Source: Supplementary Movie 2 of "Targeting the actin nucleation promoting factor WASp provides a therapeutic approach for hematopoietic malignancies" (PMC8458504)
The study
The authors work on WASp, an actin-regulating protein found only in blood-lineage cells. They test a small molecule, SMC #13, chosen by computer screening to bind WASp, on malignant and healthy human blood cells.

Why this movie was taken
It is the treated half of a pair, and Movie 1 shows the vehicle (DMSO) control. Primary chronic lymphocytic leukaemia (CLL) cells from patients were incubated with 40 µM SMC #13 for 24 h, then seeded on a chambered coverslip coated with ICAM-1 and SDF-1α and left about 30 min to settle. Single panel, transmitted-light DIC, 20x objective, no fluorescent marker. Coloured lines and spots are overlays from automatic tracking (ImageJ TrackMate), one trace per analysed cell; the meaning of the individual colours is not stated. One frame every 5 s for 20 min; printed clock in min:s, 00:00 to 20:00. Scale bar 20 µm. The treatment is not labelled in the frames; it is taken from the caption and file order.

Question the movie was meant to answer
How do the treated CLL cells behave on this surface over 20 min, and how far does each one move?

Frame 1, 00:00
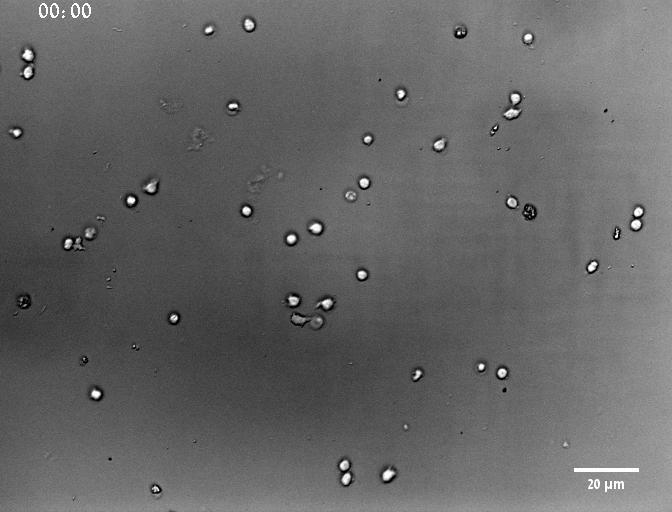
These are B-lineage leukaemia cells resting on a surface that imitates the signals they meet in lymphoid tissue. In lymphocytes generally, SDF-1α acts through CXCR4 to trigger polarisation and raise the affinity of the integrin LFA-1, which grips ICAM-1. Cdc42 and PIP2 open WASp, which switches on Arp2/3 to build branched actin that helps push a leading edge forward, while myosin pulls in the rear. Crawling therefore tests whether this machinery still works after 24 h with a WASp-binding compound; losing WASp function should leave cells rounder and their tracks shorter, though impaired adhesion, chemokine signalling or viability could do the same.

At the start most cells are compact, refractile and round, singly or in touching pairs, so few show a front and rear. A minority are pointed or irregular, and one near the centre is flattened with a ragged edge beside a pale round neighbour, so some cells can still spread or protrude. Dark granular bodies and faint flat patches are probably dying cells and remnants, which matters because dead cells also stay put. One frame cannot show movement, and the cells measure only about 4 µm against the bar, small for lymphocytes, so absolute distances need caution.

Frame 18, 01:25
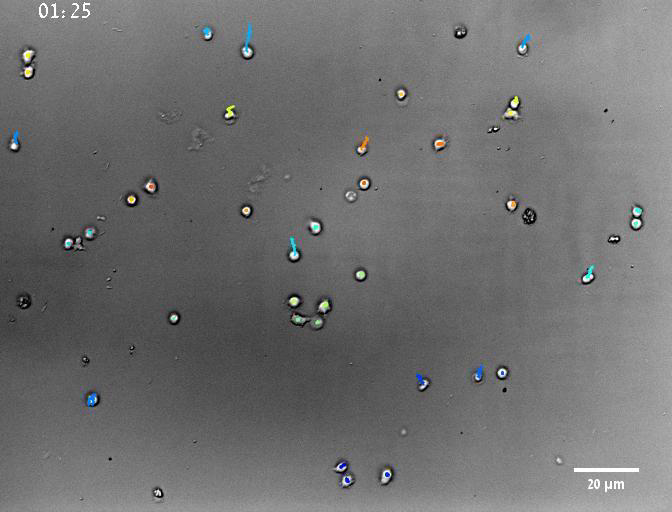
Most of the treated cells stay anchored and do not crawl: over 85 s roughly two-thirds of the tracked cells keep their place, often still round. About ten do shift, but nearly all go the same way, toward the lower edge of the field. The farthest, near the top, covers about two cell diameters yet stays compact, with no clear leading edge or trailing uropod. Some untracked particles and a dark granular body also shift that way, so much of this displacement is probably loosely held cells drifting or rolling in fluid flow rather than actin-driven migration. These short traces may therefore overstate active motility, although weak crawling in a few cells cannot be excluded.

Actin remodelling is probably not abolished. A pointed cell above the flattened pair draws in its tapered end within about 30 s and rounds up, then puts out a new blunt point on its lower side by 01:25. Another, at upper right of centre, repeatedly changes its ragged outline without travelling. Both suggest a living cortex that reshapes without sustaining a polarised front.

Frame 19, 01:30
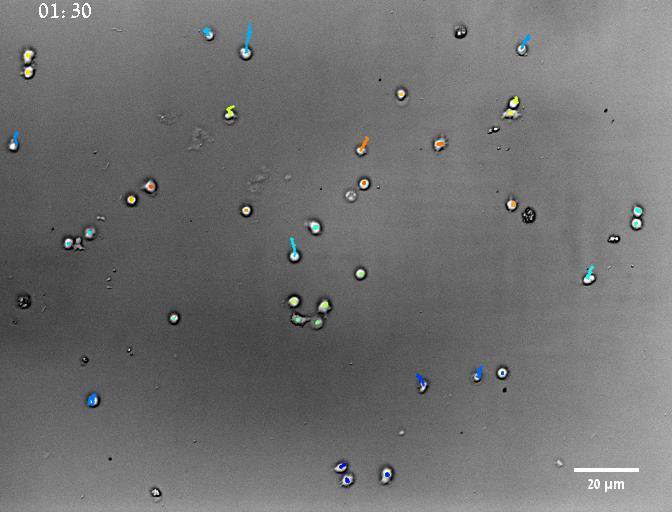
The treated cells essentially hold their positions over these 5 s, and none takes a step that clearly stands out from the jitter of loose debris. The earlier drifters averaged only a fraction of a cell diameter per 5 s at most, so this interval is too short to separate slow crawling from passive drift.

What does change is the cell edge. The ragged cell at upper right of centre redraws its outline, now bearing short spiky projections on its upper right side, yet its body stays put. Its cortex is therefore still active on a timescale of seconds, probably through actin assembly and contraction, although small blebs driven by internal pressure could look similar at this resolution. Either way, the projections do not pull the body forward, as if protrusion were not being organised into a stable front or coupled to adhesion. The round cells keep smooth outlines, and without viability information they could be inhibited, simply resting or dying.

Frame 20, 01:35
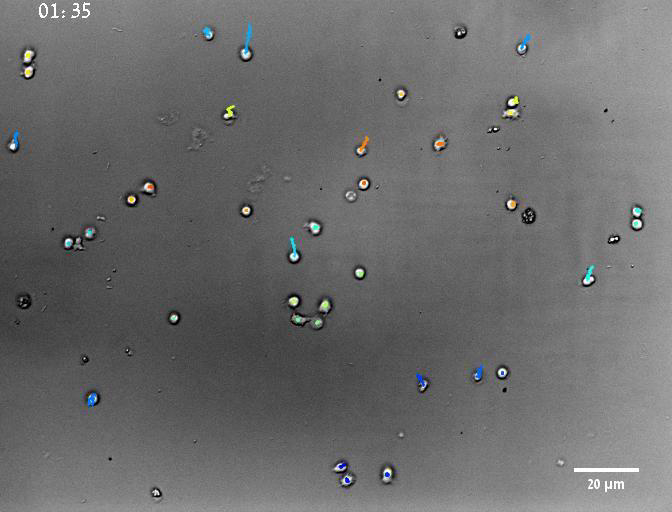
The treated cells still do not travel, but a few keep remodelling their edges. The pointed cell at left of centre, beside a smooth round neighbour, swings its tapered end downward and gains a small bump on its lower right, while its body shifts by well under a micrometre and the neighbour stays still. The cell above the track-bearing round cell near the centre turns a soft bulge on its upper left into a more ragged projection, again without following it.

Such local reshaping points to living cortices in which actin assembly and contraction probably continue, although blebbing could look similar. The ragged cell of the flattened pair keeps its contact with its pale neighbour. Displacements elsewhere are tiny and mixed, with some cells edging down and others slightly back up, so this step shows no sustained crawling and is too short to test the earlier drift explanation.

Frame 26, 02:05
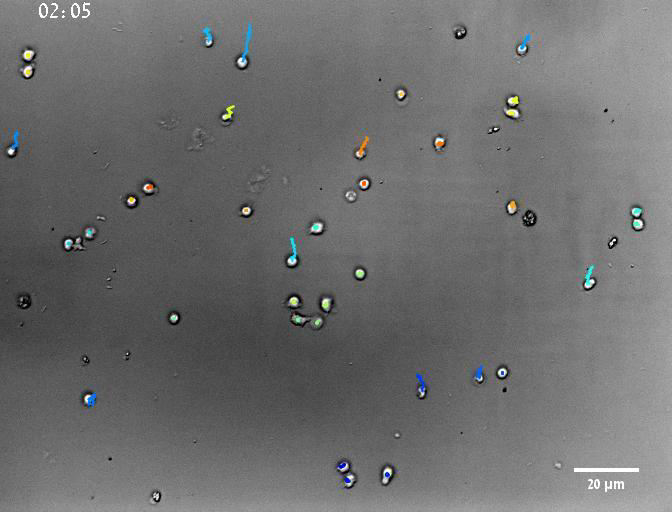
The treated population is still splitting into anchored cells that reshape on the spot and a minority that slide without visibly polarising. Above the round, track-bearing cell near the centre, the ragged cell withdraws its upper-left projection, extends a single tapered point from its lower left, then shortens that too. Its body shifts by less than a micrometre, so protrusion and retraction both work, probably through actin turnover and contraction, but no front lasts long enough to pull the cell along. The ragged cell at upper right of centre likewise tidies its sides and remains in place.

The leading drifter near the top moves a further 3 µm or so, a speed some crawling lymphocytes could reach, yet stays round. The dark granular body and several untracked particles also edge downward, while firmly held pairs do not, favouring fluid-driven displacement of weakly attached cells over a shifting stage. Weak adhesion, rather than motility, may set these track lengths.

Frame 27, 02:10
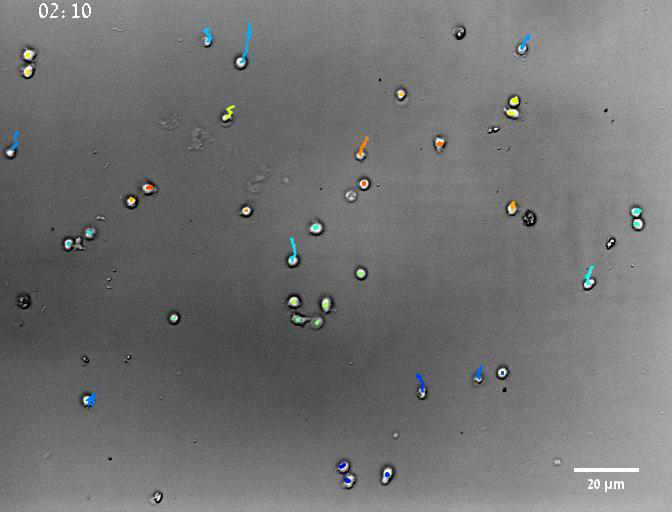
The anchored cells keep remodelling on the spot, and the clearest change is a return to a rounder shape. The ragged cell above the round, track-bearing cell near the centre has lost its remaining corners and now has an almost smooth outline, with its centre essentially unmoved. Its protrusions over the last half minute were therefore transient. The cortex probably pulled them back by contraction before adhesion could stabilise a front, as expected if branched actin is poorly sustained, though unstimulated or weakly adherent lymphocytes could do the same.

The ragged cell at upper right of centre does the opposite, drawing into a wedge with a broad upper edge and a tapered lower end. This resembles brief polarity, but the body does not advance, so it is not yet migration.

The drifters shift by about half a micrometre at most, no more than some untracked particles, so this step adds no evidence of active crawling.

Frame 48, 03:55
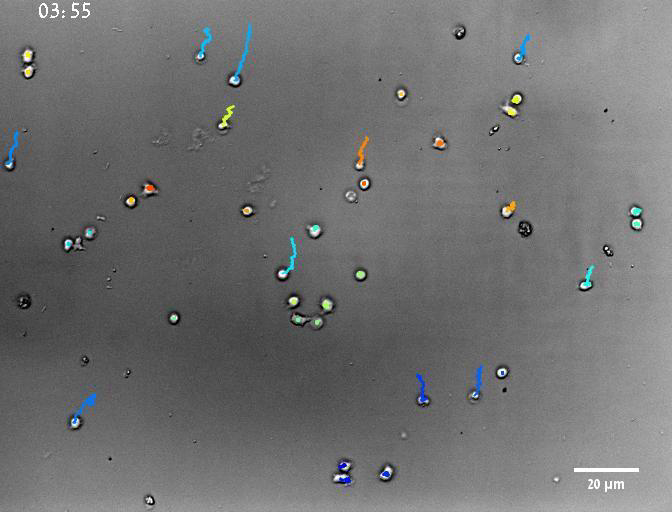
The treated population remains mostly non-migratory, and the evidence that its travelling minority is being carried by fluid is now stronger. The fastest cell, at lower left, covers about 8 µm in 105 s, while several others go roughly 5–6 µm. Most veer the same way, down and left, and stay compact without a lasting front. Faint debris patches that cannot crawl shift about as far in a similar direction, and the dark granular body follows more slowly. Small specks and many cells hold still, so stage drift is unlikely; differences in grip probably decide which cells move. Some active crawling could still be hidden within this drift.

Anchored cells keep reshaping. The cell near the centre that had rounded up becomes irregular again: it points to its left by about 02:25, draws that in, then extends short processes from its upper left that are still present at 03:55. Its rounding was therefore a pause rather than loss of cortical activity. The cell beside the granular body shifts about 2 µm, but its neighbour moves as well, making this weak evidence for migration.

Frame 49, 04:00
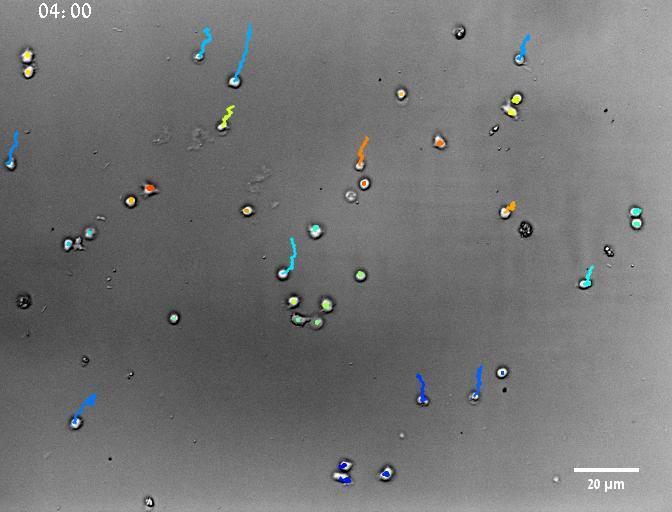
The treated cells stay in place over these 5 s, and what activity there is remains local reshaping. The ragged cell at upper right of centre redraws its corners into a tilted wedge, while its body moves no more than the jitter. The irregular cell touching a round partner, farther right, now shows a small point at its lower right as well as its existing upper-left process. Ends that taper in opposite directions suggest competing protrusions, or a trailing tether, rather than one dominant front. Actin assembly and contraction probably continue, but polarity is not consolidating.

The cell beside the granular body slips about half a micrometre down and left while that body barely moves. This could be a small active step or looser attachment, and it is too slight to decide. Other travellers and small debris shift by similar amounts in mixed directions, one cell at lower right even edging back. The shared drift is therefore not resolvable in this step, which neither strengthens nor weakens the flow explanation.

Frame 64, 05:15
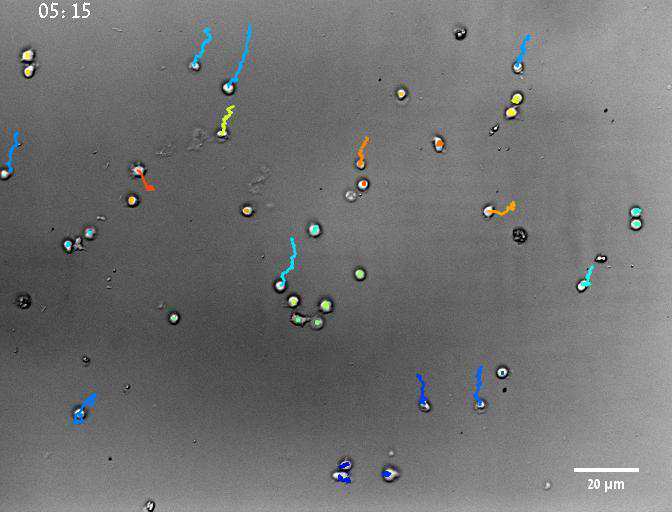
At least one treated cell now crawls actively. The pointed cell left of centre, beside a smooth round neighbour, reshaped almost in place until about 04:25, then advanced steadily up and left for some 6 µm, keeping a ragged, changing outline. Its round neighbour barely moves and a nearby debris patch slides down, so flow cannot easily explain this. Its earlier failed protrusions probably gave way to a sustained front, with adhesion and rear contraction coupled to it; enough actin-driving activity therefore persists in this cell, through residual WASp, N-WASP or formins.

The cell beside the granular body travels about 5 µm almost straight left, outpacing that body's down-left slide, so crawling is plausible there too. The lower-left traveller turns back upward by about 3 µm, so my reading of it as simply flow-carried now looks doubtful.

Most other travellers still slide downward, compact. The irregular cell touching a round partner loses its opposing points and rounds up, so polarity remains unstable there.

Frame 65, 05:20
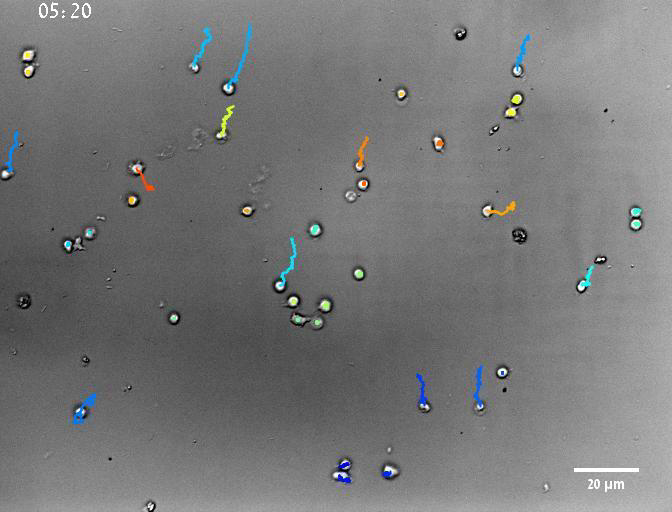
The pointed cell left of centre is still crawling: it advances roughly another 0.8 µm up and left, close to its average pace since about 04:25, while its smooth round neighbour and the nearby faint debris patches hold still. Its outline stays fringed with short projections around much of the edge rather than forming one broad front. Its cortex is probably still coupling actin-driven protrusion to adhesion and contraction, so the drug has not stopped this cell, though one 5 s step alone would be weak evidence.

The cell beside the granular body slips only about a third of a micrometre further left while that body stays put. This continues its recent heading, but a step this close to the jitter adds little to the case for crawling.

The compact traveller at upper right steps about 1 µm downward, but the touching pair below it does not move. Loose attachment in flow still fits, yet weak crawling is possible. Most other cells stay anchored, so sustained polarity remains the exception.

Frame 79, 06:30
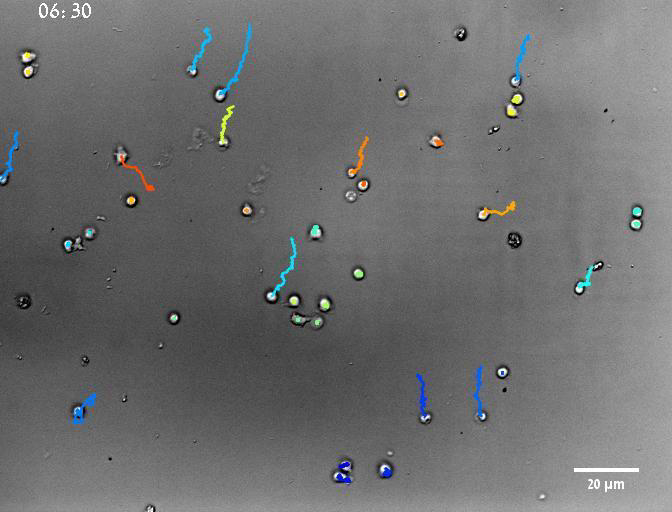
The pointed cell left of centre is still the clearest crawler, and it can now steer: it goes mainly left until about 05:50, then turns upward, covering about 6 µm in 70 s. Its outline redraws throughout and ends drawn out along the new heading, while its round neighbour stays put and nearby debris patches do not follow. Its dominant protrusion has probably shifted around the cortex, with adhesion and rear contraction following. After about 06:10 it slows markedly, so this polarity may be faltering.

The cell beside the granular body moves only about 2 µm down and left, while that body moves about 2 µm the same way; my case for crawling there is weaker now. Most compact travellers sink 2–3.5 µm, though two go only about 1 µm. The faint debris patch left of centre, which cannot crawl, sinks almost 4 µm, again favouring flow.

A previously round cell just above centre becomes broad-based with a narrow top by 06:20, and the ragged cell at upper right of centre flattens into a wedge nearly in place, so cortical remodelling persists without much travel.

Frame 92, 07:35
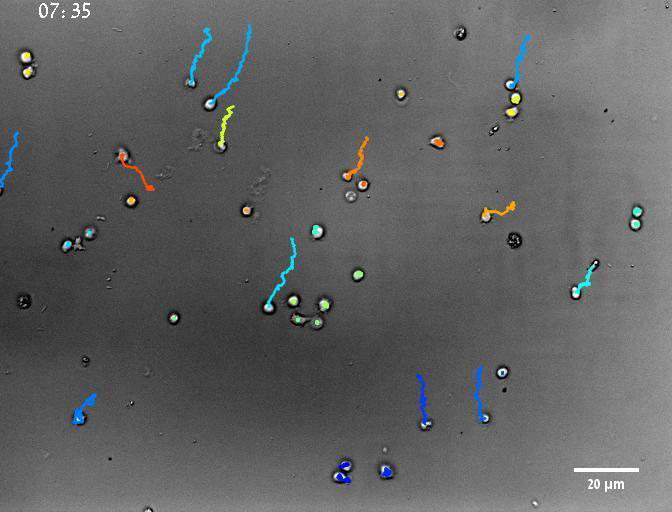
The clearest crawler has stalled: the pointed cell left of centre, which was already slowing, makes almost no net progress over these 65 s. Its edge stays ragged and keeps changing, so it has lost productive travel rather than cortical activity. Protrusion has probably become uncoupled from adhesion and rear contraction, or rival protrusions now cancel out. The drug may shorten such runs, but lymphocytes also pause naturally, and only the control can separate these.

The cell beside the granular body turns back by about 1 µm while that body stays put, so it has no persistent direction either. Shape polarity is equally brief elsewhere: the broad-based cell just above centre rounds up by about 06:50, while the ragged cell at upper right of centre becomes a smoother, elongated wedge without advancing.

The leading drifters near the top slide about 4 µm downward and stay compact. A free particle near the lower edge moves about 3 µm in a similar direction, so passive transport probably still dominates the longest tracks. Most other cells remain anchored.

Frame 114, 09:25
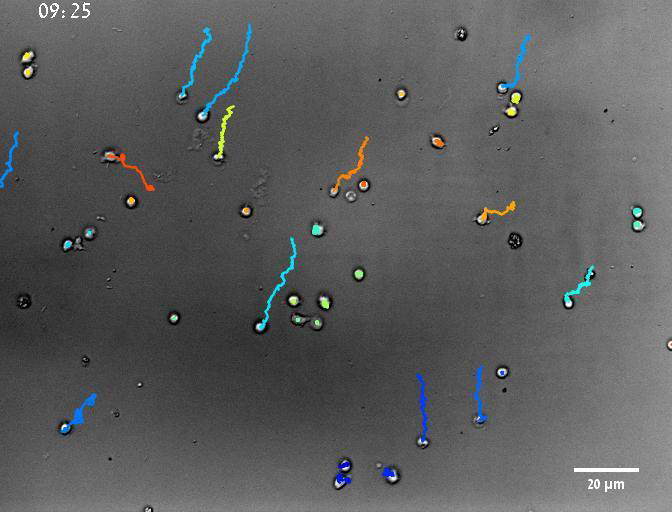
The pointed cell left of centre resumes crawling, so its stall was a pause rather than a permanent loss of motility. It reshapes almost in place until about 08:30, then advances some 4 µm left in under a minute and ends elongated along that path. Its round neighbour stays still and the nearby debris patch slips only slightly, so flow explains this poorly. Protrusion, adhesion and rear contraction have probably become coupled again, leaving this cell with intermittent motility.

Flow gains its best support so far near the centre: a faint debris patch slides about 7 µm down and left, matching the two compact travellers there, which cover roughly 6 µm each in the same direction. The granular body stays put, consistent with differences in grip.

The cell just above centre becomes angular, puts out a brief side point, then squares off in place. Most other cells remain anchored, so cortical activity still rarely becomes travel.

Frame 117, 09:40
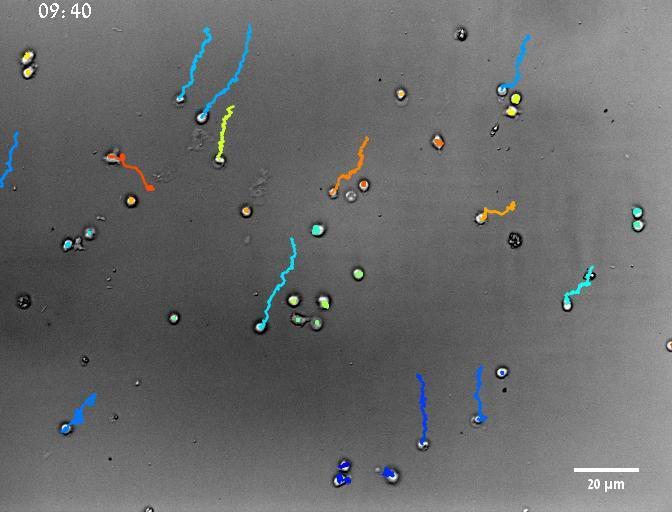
The treated cells make almost no productive movement over these 15 s, and the pointed cell left of centre stops advancing again. Its body slips back by about 1 µm while a thin tapered end still points left along its old heading. A front that keeps its shape but yields no travel suggests that protrusion has briefly lost its coupling to adhesion, or that the cell recoiled on weak grip. One reversal this small cannot tell these apart, but it fits the stop-and-go motility seen so far.

Elsewhere the cortex changes shape without travel. The ragged cell at upper right of centre turns from a smooth oval into a diamond with opposed points, so competing protrusions probably still prevent one front from dominating. The cell beside the granular body draws in its ragged edge and becomes rounder.

Compact travellers near the top slide only about 1 µm downward. Free specks shift as far but in different directions, so this interval adds little to the flow argument.

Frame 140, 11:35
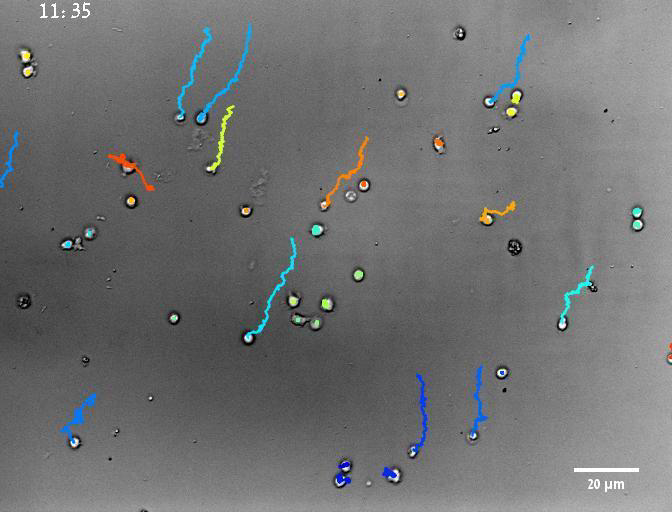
The pointed cell left of centre reverses. Between about 09:45 and 10:45 it retreats roughly 7 µm back along its own path, then edges about 2 µm left again while drawing in its long axis. The slip noted at 09:40 was therefore the start of a larger reversal. Elastic recoil would usually be faster, so its front probably collapsed and polarity switched, with myosin contraction drawing the body back. However, a free speck at lower left moves rightward over the same period, so weak grip plus flow could contribute. Either way, the cell's direction does not persist.

The cell beside the granular body also turns back, by about 2 µm.

Most compact travellers descend another 4–6 µm without a clear front. A faint debris patch left of centre sinks about 8 µm, so transport persists. It goes almost straight down, whereas the nearest traveller also veers left, leaving room for some crawling or uneven flow. One former drifter near the top now holds still, probably through firmer adhesion or because it is caught beside a fixed patch of debris just below it. The ragged cell at upper right of centre elongates nearly in place.

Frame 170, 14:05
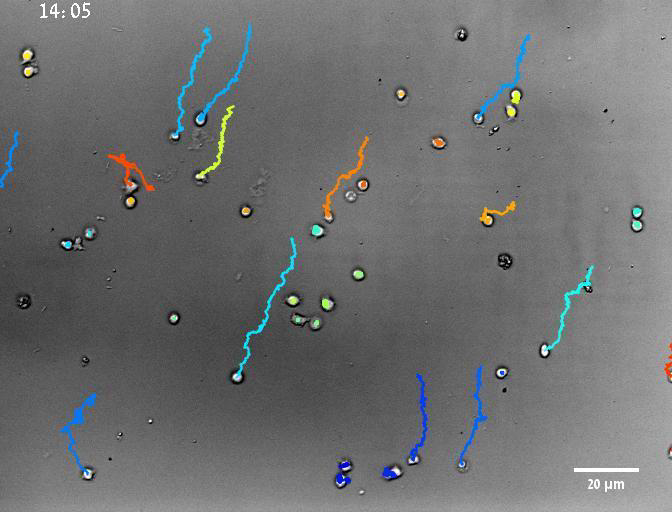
The pointed cell left of centre is on the move again, heading down toward its round neighbour. It covers about 6 µm in uneven steps, most of it by 13:20, more compact for much of the run, then regains a ragged, angular outline and nearly touches the neighbour, which stays put. Its repeated turns leave it only about 6 µm from its starting point. This leg runs with the common drift, so loosened grip and flow may contribute as much as renewed polarity.

Transport is strong here. The granular body slides about 5 µm down and left while the cell beside it holds still, and a free speck at lower left sinks about 7 µm. The lower-left traveller goes about 10 µm down but to the right, and the farthest traveller about 12 µm down and left, still round and outpacing a debris patch that goes 5–6 µm. Cells projecting higher into flow could be carried faster, but some active contribution remains possible.

The ragged cell at upper right of centre swaps its long axis from vertical to horizontal in place, so its cortex remodels without travel.

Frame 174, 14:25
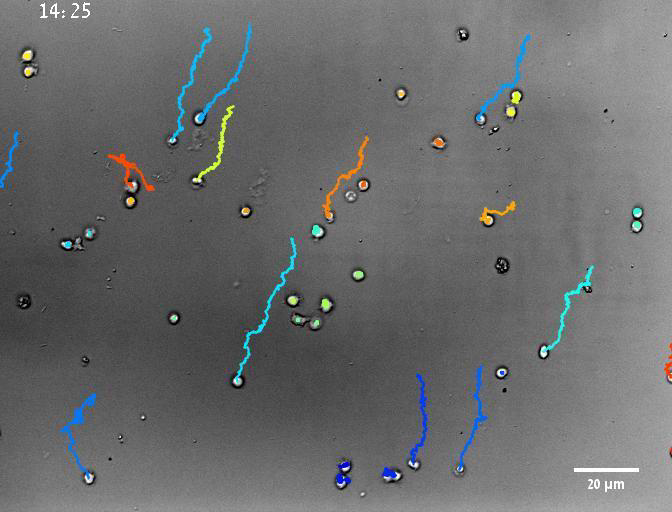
The pointed cell left of centre ends its downward run and rounds up. Its corners smooth out while its body stays put, almost touching its still round neighbour. Its front has probably been drawn in by cortical contraction, the same loss of polarity that closed its earlier runs, although the neighbour may simply be in its way.

Transport continues around it. The granular body slides about 1.5 µm down and left in 20 s, and compact travellers near the top, near the centre and at the lower edge move about as far, mostly downward. A body that shows no sign of crawling thus keeps pace with the tracked cells. Flow is not the whole answer, since a free speck at lower left goes up and left instead and the upper-right traveller slips slightly back, suggesting uneven local currents and differences in grip.

The ragged cell at upper right of centre shortens from its horizontal stretch into a more compact, pointed diamond in place, so its cortex still remodels without travel.

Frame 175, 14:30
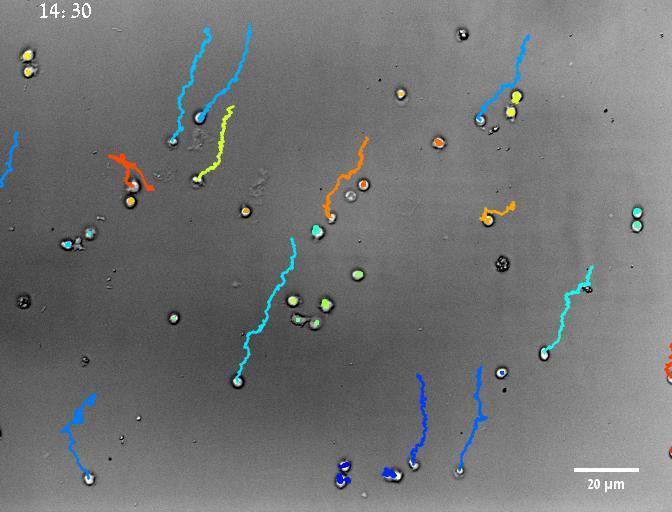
The treated cells make no clear progress over these 5 s, and the downward transport of the previous interval is not resolvable here. The pointed cell left of centre stays rounded beside its still neighbour, shifting by only about half a micrometre, so it has not yet built a new front; its cortex is probably between protrusive episodes, as in its earlier pauses.

The compact traveller near the centre, above the round track-bearing cell, steps nearly 1 µm down and to the right, instead of its usual down and left, while that neighbour stays fixed. It gives no sign of a new polarity, so a local current or slipping grip is more likely than steering. The lower-right traveller continues down by about half a micrometre, while the granular body edges slightly up and a free speck at lower left moves about 1 µm left. Such mixed directions fit loose attachment in uneven local currents, but steps this small cannot separate drift from weak crawling. Most other cells remain anchored.

